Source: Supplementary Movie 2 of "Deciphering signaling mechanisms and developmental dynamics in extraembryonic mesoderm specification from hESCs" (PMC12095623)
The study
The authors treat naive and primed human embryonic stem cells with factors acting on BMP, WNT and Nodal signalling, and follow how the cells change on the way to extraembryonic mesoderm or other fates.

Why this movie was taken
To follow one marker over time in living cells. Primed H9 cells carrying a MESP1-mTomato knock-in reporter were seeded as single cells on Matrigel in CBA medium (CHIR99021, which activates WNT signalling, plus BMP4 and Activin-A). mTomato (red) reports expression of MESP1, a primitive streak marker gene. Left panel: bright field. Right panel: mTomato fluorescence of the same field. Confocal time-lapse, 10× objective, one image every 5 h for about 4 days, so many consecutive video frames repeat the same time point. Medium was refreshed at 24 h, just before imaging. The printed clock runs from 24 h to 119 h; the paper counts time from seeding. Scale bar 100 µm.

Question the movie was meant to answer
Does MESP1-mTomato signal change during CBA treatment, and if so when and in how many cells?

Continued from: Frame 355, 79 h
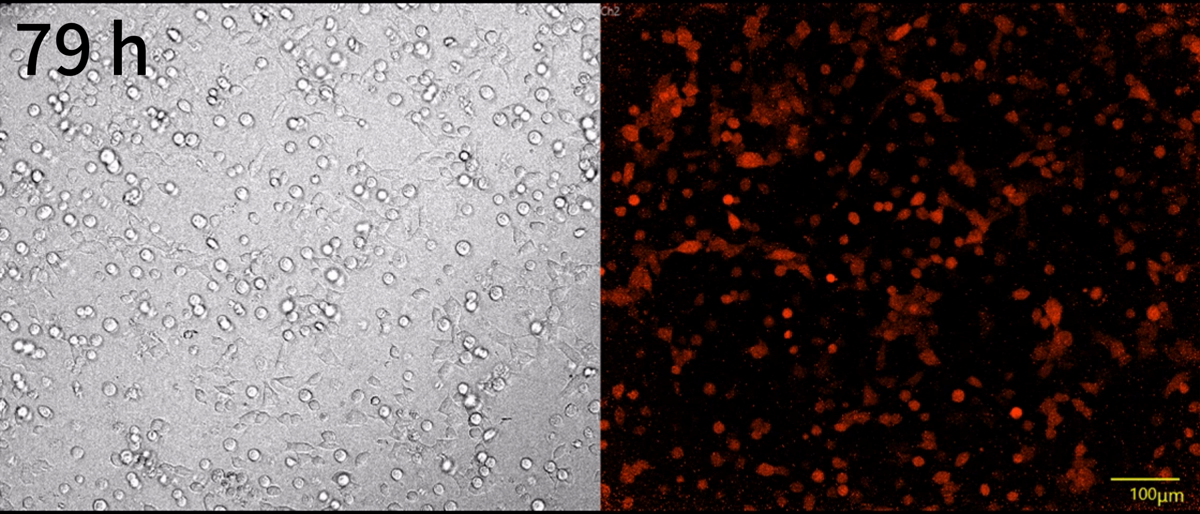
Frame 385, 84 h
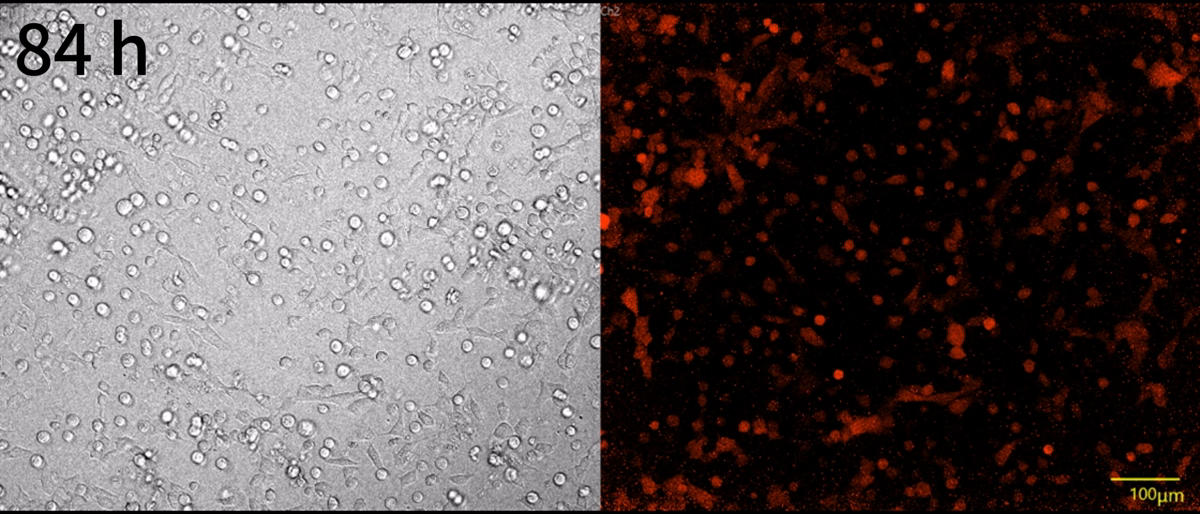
The cells are still losing MESP1 reporter, and the loss is now clear in attached and rounded cells alike. At 84 h most mTomato-positive cells are dimmer than at 79 h, and clearly bright ones fall by about 40% in number. The typical attached cell keeps roughly 70% of its 74 h signal, so most spread cells are faint but still distinct from cell-free ground. Bright field shows no increase in cell number large enough for division alone to explain this, so protein turnover with little new synthesis is likely. That fits MESP1 being silenced after its pulse, although bleaching or focus drift could still add to the fading.

The long chain has gone, and attached cells now include long spindles, broader flattened cells and a star-like group with radiating, elongated arms. Flattening thins the signal, so some of the dimming may be a change of shape. These shapes suggest an increasingly mesenchymal, motile state, but do not identify the fate. Rounded cells have become crowded in some areas and sparser in others; many are probably loosely attached and carried by the medium, so their displacement is not evidence of active migration.

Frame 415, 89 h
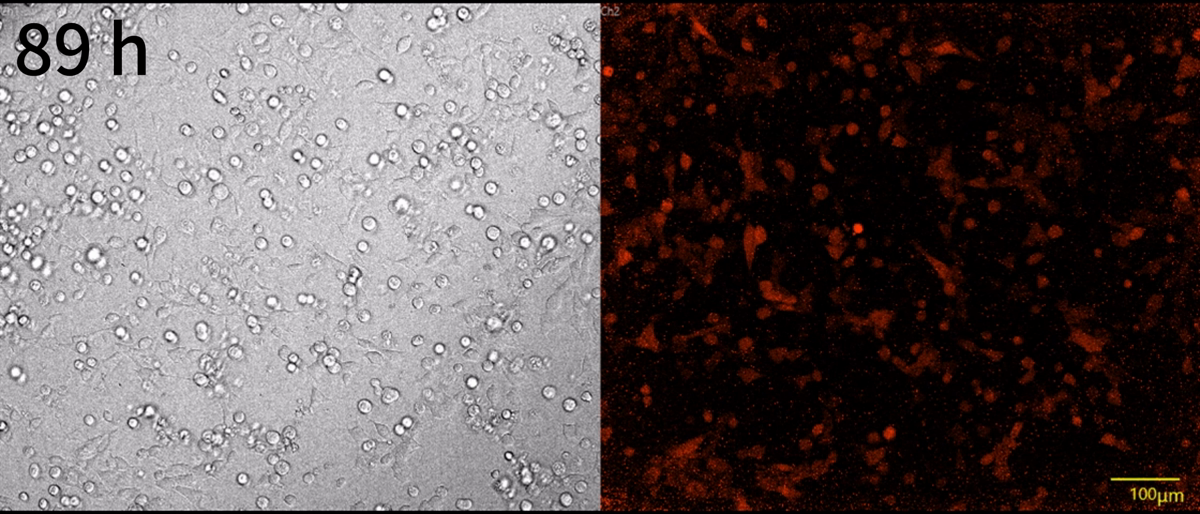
The cells still carry leftover MESP1 reporter, but the pool keeps shrinking: at 89 h the number of bright cells has about halved since 84 h and the strongly positive clumps are mostly gone, leaving a more uniform, faint population. That fits decay of stable mTomato with little new synthesis.

The loss falls on both kinds of cell. The typical attached cell and the typical rounded cell each lose about a quarter of their signal. Only about a third of the refractile rounded cells still carry clear mTomato, perhaps because their health declines or because they lie above the focal plane. Attached cells, including broad, flattened and teardrop-shaped ones, are easier to pick out mainly because they cover more ground, so this is not evidence of reactivation.

The star-like group has dispersed or rearranged, and attached cells form new, small groups, so contacts remain temporary. One small, intense body with tiny fragments beside it is probably a dying, condensed cell. Cell number shows no clear rise, so division alone still cannot explain the fading.

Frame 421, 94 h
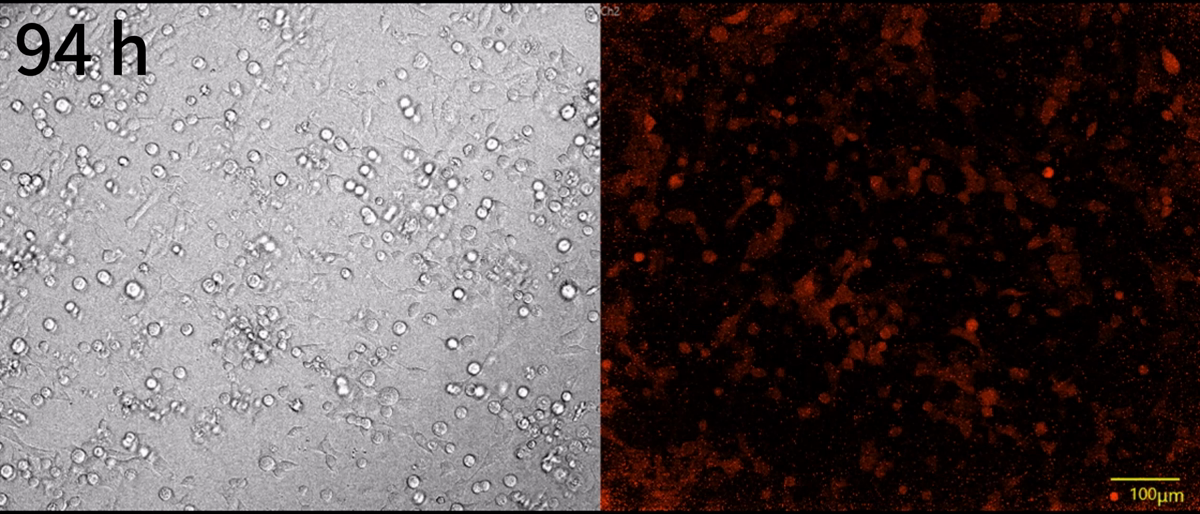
The cells have lost a little more MESP1 reporter, and the attached cells share in the loss. The well-defined, brighter teardrop and flattened cells of 89 h are no longer recognisable, and most spread cells at 94 h are faint, diffuse patches. This gives no support to lasting MESP1 transcription in attached cells. They have, however, become broad and flat, with several joined into sheet-like patches, and spreading thins the signal, so dimmer need not mean proportionally less mTomato per cell. The drop over this interval is modest, as expected when a stable protein pool turns over slowly.

Spread positive cells have joined into a new branched group partly enclosing a gap, so contacts are still being remade. Beside it, bright field shows a tight clump of small rounded cells, several weakly mTomato-positive; they may be adhering to one another or dying, and the reporter cannot say which. The few isolated, intense small bodies are probably condensed, dying cells rather than new MESP1 activation. Medium unchanged for 70 h may be adding stress.

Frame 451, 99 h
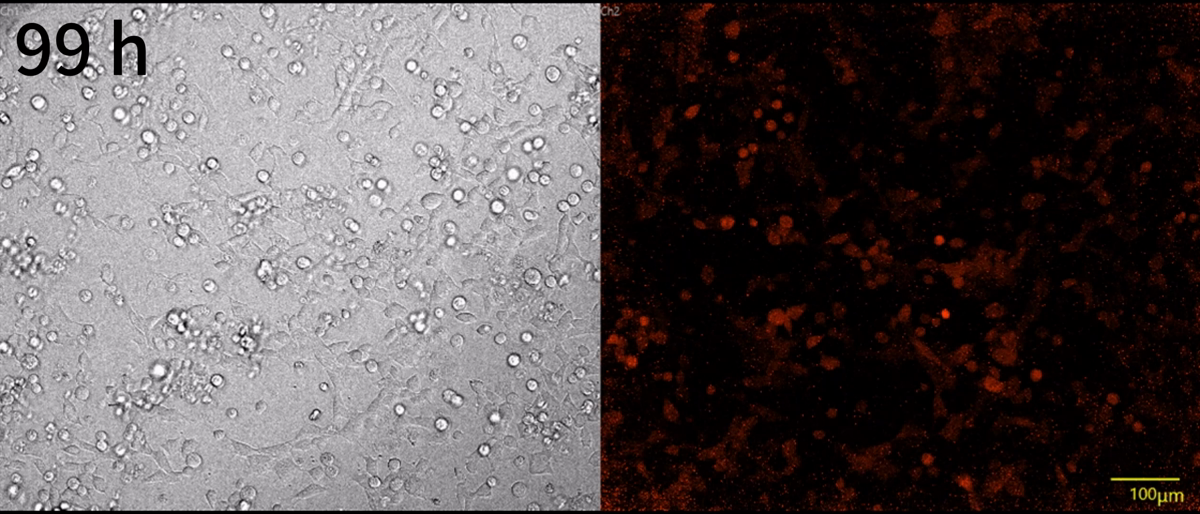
The MESP1 reporter is now down to roughly 40% of its peak across the field, in attached cells and rounded cells alike. The diffuse haze of 94 h is weaker at 99 h, but the cell-free background has dropped with it, and the signal of the typical attached cell above that background has not clearly changed. The haze is therefore a poor guide to transcription, and the clearer loss is among the brightest cells. The branched group of 94 h is gone, and bright field shows broad, flattened cells and a bundle of aligned spindles. Many of these carry only faint mTomato, but at least one flattened, touching group still stands out. Later activation, slower turnover or overlap could explain it, so it is not evidence of ongoing transcription.

A loose group of small rounded cells is distinctly positive, but compact shape concentrates leftover mTomato, so renewed activation is not needed. More refractile rounded cells form granular clumps, and only about a fifth of them carry clear mTomato. Aggregation of weakly adherent cells, with some dying, is likely; drifting could also have removed single cells from view. The flattening and persistence of attached cells are consistent with surviving mesoderm-like cells, but their fate needs other markers.

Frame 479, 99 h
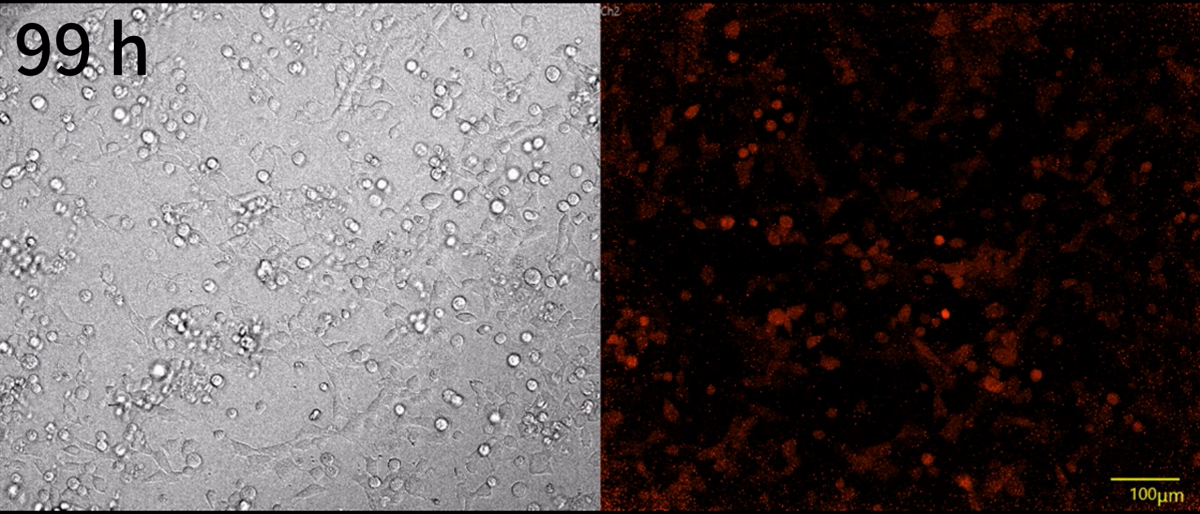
The cells are still at 99 h: the same image is repeated, and every cell keeps its position, outline and mTomato level. The steady signal does not mean that the remaining reporter has stabilised, and the unchanged clumps do not mean that aggregation has stopped.

The 104 h image can help. If only leftover protein remains, the flattened groups that are still positive should keep dimming wherever they move. If some cells still transcribe MESP1, a subset should hold its brightness while its neighbours fade, although 5 h gaps make it hard to know that they are the same cells, and slow turnover could look much the same over so short a time.

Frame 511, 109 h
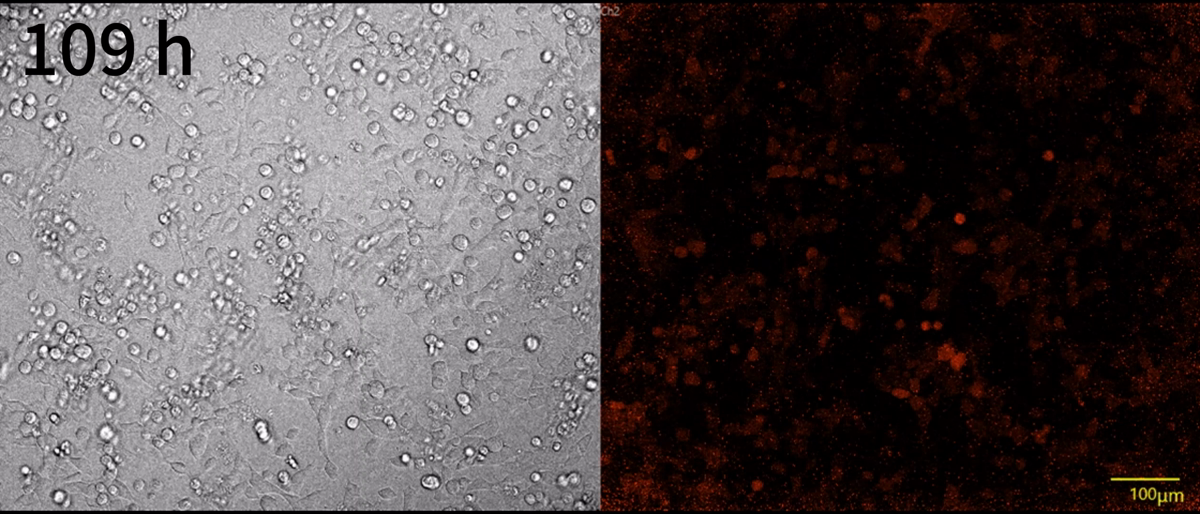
The population's pool of MESP1 reporter is low and now shrinks slowly, to about a third of its peak. From 99 to 109 h the typical attached cell hardly changes, while the number of clearly positive cells about halves. That fits slow turnover of leftover protein, but would also allow weak transcription in some cells. At 104 h, spread and elongated cells form a faint, branched network around gaps; by 109 h it has rearranged. A small touching cluster is distinctly positive at 109 h, and a bright group lay at almost the same place at 104 h, so these may be the same cells; whether they still transcribe MESP1, are simply thick or activated late cannot be told.

Rounded cells are abundant in bright field, and their granular clumps now stay roughly in place for 5 h, as if stuck together or to the layer below. Only about 15% of refractile cells have clear mTomato. Gradual turnover, cell death or a focal plane below them could explain this. One intense, cell-sized round body present at 104 h is not recognisable at 109 h; it was probably a loose or dying cell that drifted away, rather than a sign of renewed MESP1 expression. Broad, flattened cells and spindles persist, so reporter loss does not mean that all cells have died.

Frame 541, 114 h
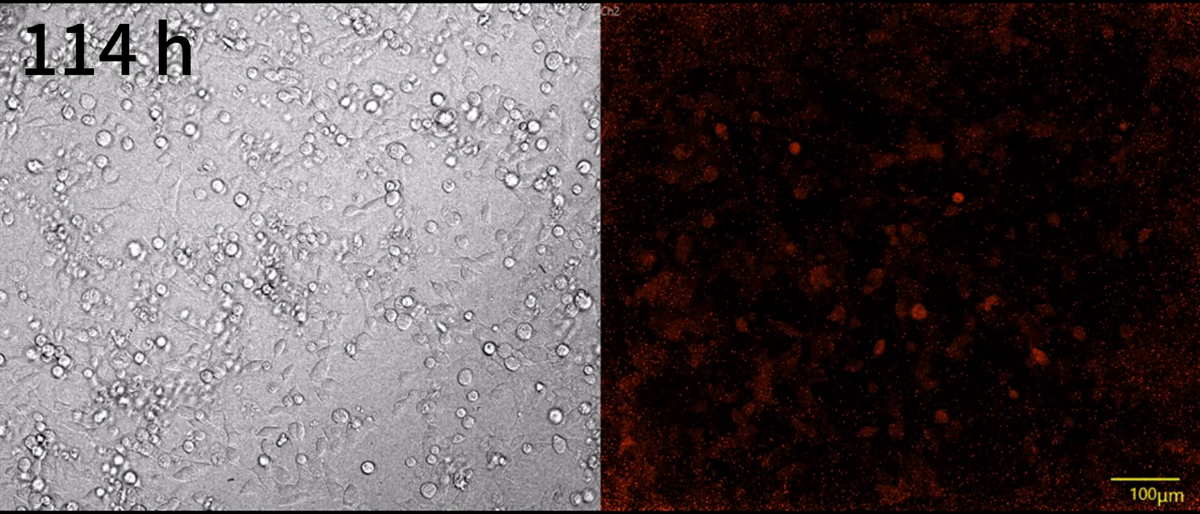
The population now holds only a modest remnant of MESP1 reporter. The touching cluster that stood out at 109 h is no longer recognisable, and some twenty to thirty mostly separate cells clearly exceed the haze at 114 h. If the cluster's members separated, their overlap had probably exaggerated its brightness; they could also have died or drifted away. The cluster therefore gives no support for a lasting group that keeps MESP1 on.

One of the remaining positive cells is teardrop-shaped, suggesting an attached, living cell, while others are round. They may have activated MESP1 late, degraded less mTomato or still transcribe weakly, and 5 h gaps prevent tracing them back. The fine speckle toward the field edges does not outline cells, so it is not returning expression.

Broad, flattened cells and spindles persist in bright field with little mTomato per unit area, as expected of survivors that have left the MESP1 state and spread. Many rounded cells and granular clumps remain, some in nearly the same place as 5 h before, so poor adhesion and probably some death continue beside them.

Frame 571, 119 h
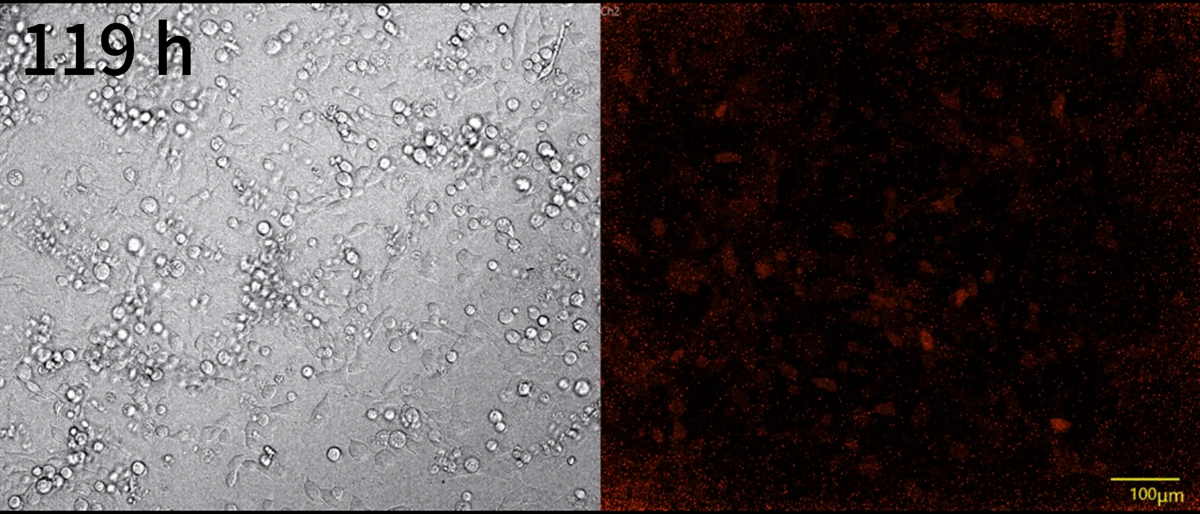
The cells end the movie with a faint remnant of MESP1 reporter, typically between a quarter and a third of its 64 h brightness, and the clearest signals now lie mainly in attached-looking cells. The round positive cells that stood out at 114 h are no longer recognisable at 119 h, and the broad, diffuse patches have weakened. The dozen or so cells still well above background are mostly elongated or angular, so rounding cannot be what concentrates their signal. They probably carry the last stable mTomato in surviving cells, though weak transcription remains possible.

Many rounded cells have gathered into denser clumps that are nearly dark for mTomato. Between them lie broad, flattened and spindle-shaped cells that cover much more ground each than the small cells of 64 h, so thinning exaggerates their loss of reporter. Poor adhesion, with some death, probably explains the clumping.

Overall, CBA gave a transient response: mTomato appeared by about 29 h, reached most cells by 54–64 h, then faded slowly, taking more than a day to halve. MESP1 transcription probably rose and fell earlier than the reporter. Bleaching and ageing medium remain possible contributors, and the cells' later fate needs other markers.

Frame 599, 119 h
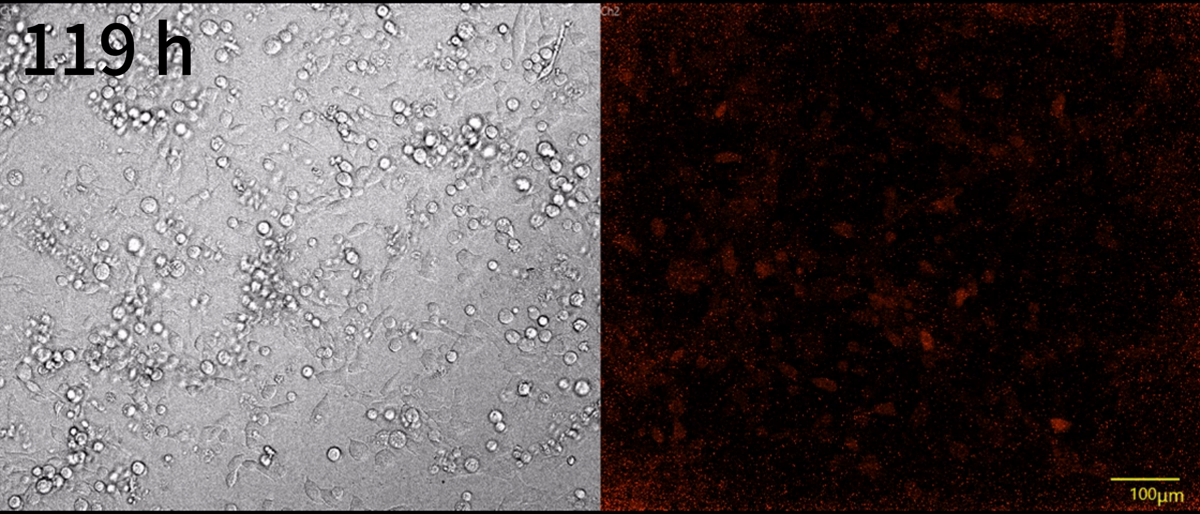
The cells have not moved beyond 119 h: this is the same time point, and every cell keeps its position, outline and mTomato level. The faint signal that remains therefore does not show a stable, low level of MESP1 expression, and the unchanged rounded clumps and spindles do not show that the cells have stopped moving or dying.

The movie ends here, so it cannot settle whether the last positive cells hold only leftover mTomato or still transcribe MESP1 weakly. Measuring MESP1 mRNA over time, or using a destabilised reporter, would separate these, and cells imaged less often would test for bleaching. The 119 h summary stands, but its "most cells" is an estimate by eye, since crowding and faint signals prevented an exact count. Because single cells could not be followed, the transient response describes the population, and pulse length in any one cell remains unknown.

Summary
CHIR99021, BMP4 and Activin-A push primed human ES cells toward a primitive streak-like state. In other systems, β-catenin and SMAD signalling induce TBXT and EOMES, which help activate MESP1; this movie shows only the reporter. At 24 h no cell had detectable mTomato. A handful were positive at 29 h, about a dozen at 34 h, roughly 65 at 39 h, 140 at 44 h and 240 at 54 h. Up to 44 h cell number barely rose, so most cells newly switched on; later, division probably contributed. The response levelled off at 59–64 h with nearly 300 clear positives. It then faded slowly: the brightest and rounded cells dimmed first, by 74 h, attached cells from 79 h, and at 119 h cells kept about a quarter to a third of their 64 h brightness. MESP1 transcription probably fell before the signal did, because mTomato lingers and is diluted by division. Meanwhile, attached cells remade loose, branched contacts, as motile mesenchymal cells might, and became broad and flat from about 84 h. Refractile rounded cells accumulated and later clumped, probably through poor adhesion and some death.

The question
Yes: MESP1-mTomato rises and then falls. It is absent at 24 h, first visible at 29 h, in about half of the cells or a little more at 44 h, and in most of the population at 54–64 h. Total signal is about 12% below its maximum at 74 h, near 40% of it at 99 h and about a quarter at 119 h. The timing resembles that reported for an H9 MESP1-mTomato line, which lit up after 24 h of BMP4 and peaked at day 3 [PMC7295063]. The movie answers "how many" only partly, because counts depend on a brightness threshold and crowded or faint cells blur the fraction. The timing of transcription, each cell's pulse length, and the contribution of bleaching, focus and cell flattening remain unresolved. With no untreated culture shown, the response cannot be attributed to CBA from this movie alone.

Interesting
First, isolated cells switch on at scattered places and different times (29–44 h), and a cell's brightness hardly predicts that of its nearest neighbours. They may respond independently, with cell-cycle phase or signalling level setting the delay. The asynchrony is clear; its cause is a guess. Imaging every 10–15 min with cell-cycle and SMAD reporters, at several densities, would test it.

Second, refractile rounded cells become abundant, and the share with clear mTomato falls from about three-quarters at 54 h to half at 74 h and very few at 119 h, when many lie in clumps. MESP1-expressing cells may lose adhesion and later die, but cells lifted above the focal plane would also look dark. The rounding is clear; death is only probable. Live caspase and membrane-integrity dyes, z-stacks, and refreshed medium or different matrices could distinguish these.

Third, attached cells repeatedly build and dissolve branched groups, then flatten into broad cells and sheet-like patches as mTomato fades. This could be mesenchymal migration and differentiation continuing after MESP1 shut-off, with moderate confidence. Nuclear tracking, E- and N-cadherin staining, and lineage tracing with later mesoderm markers would test it.

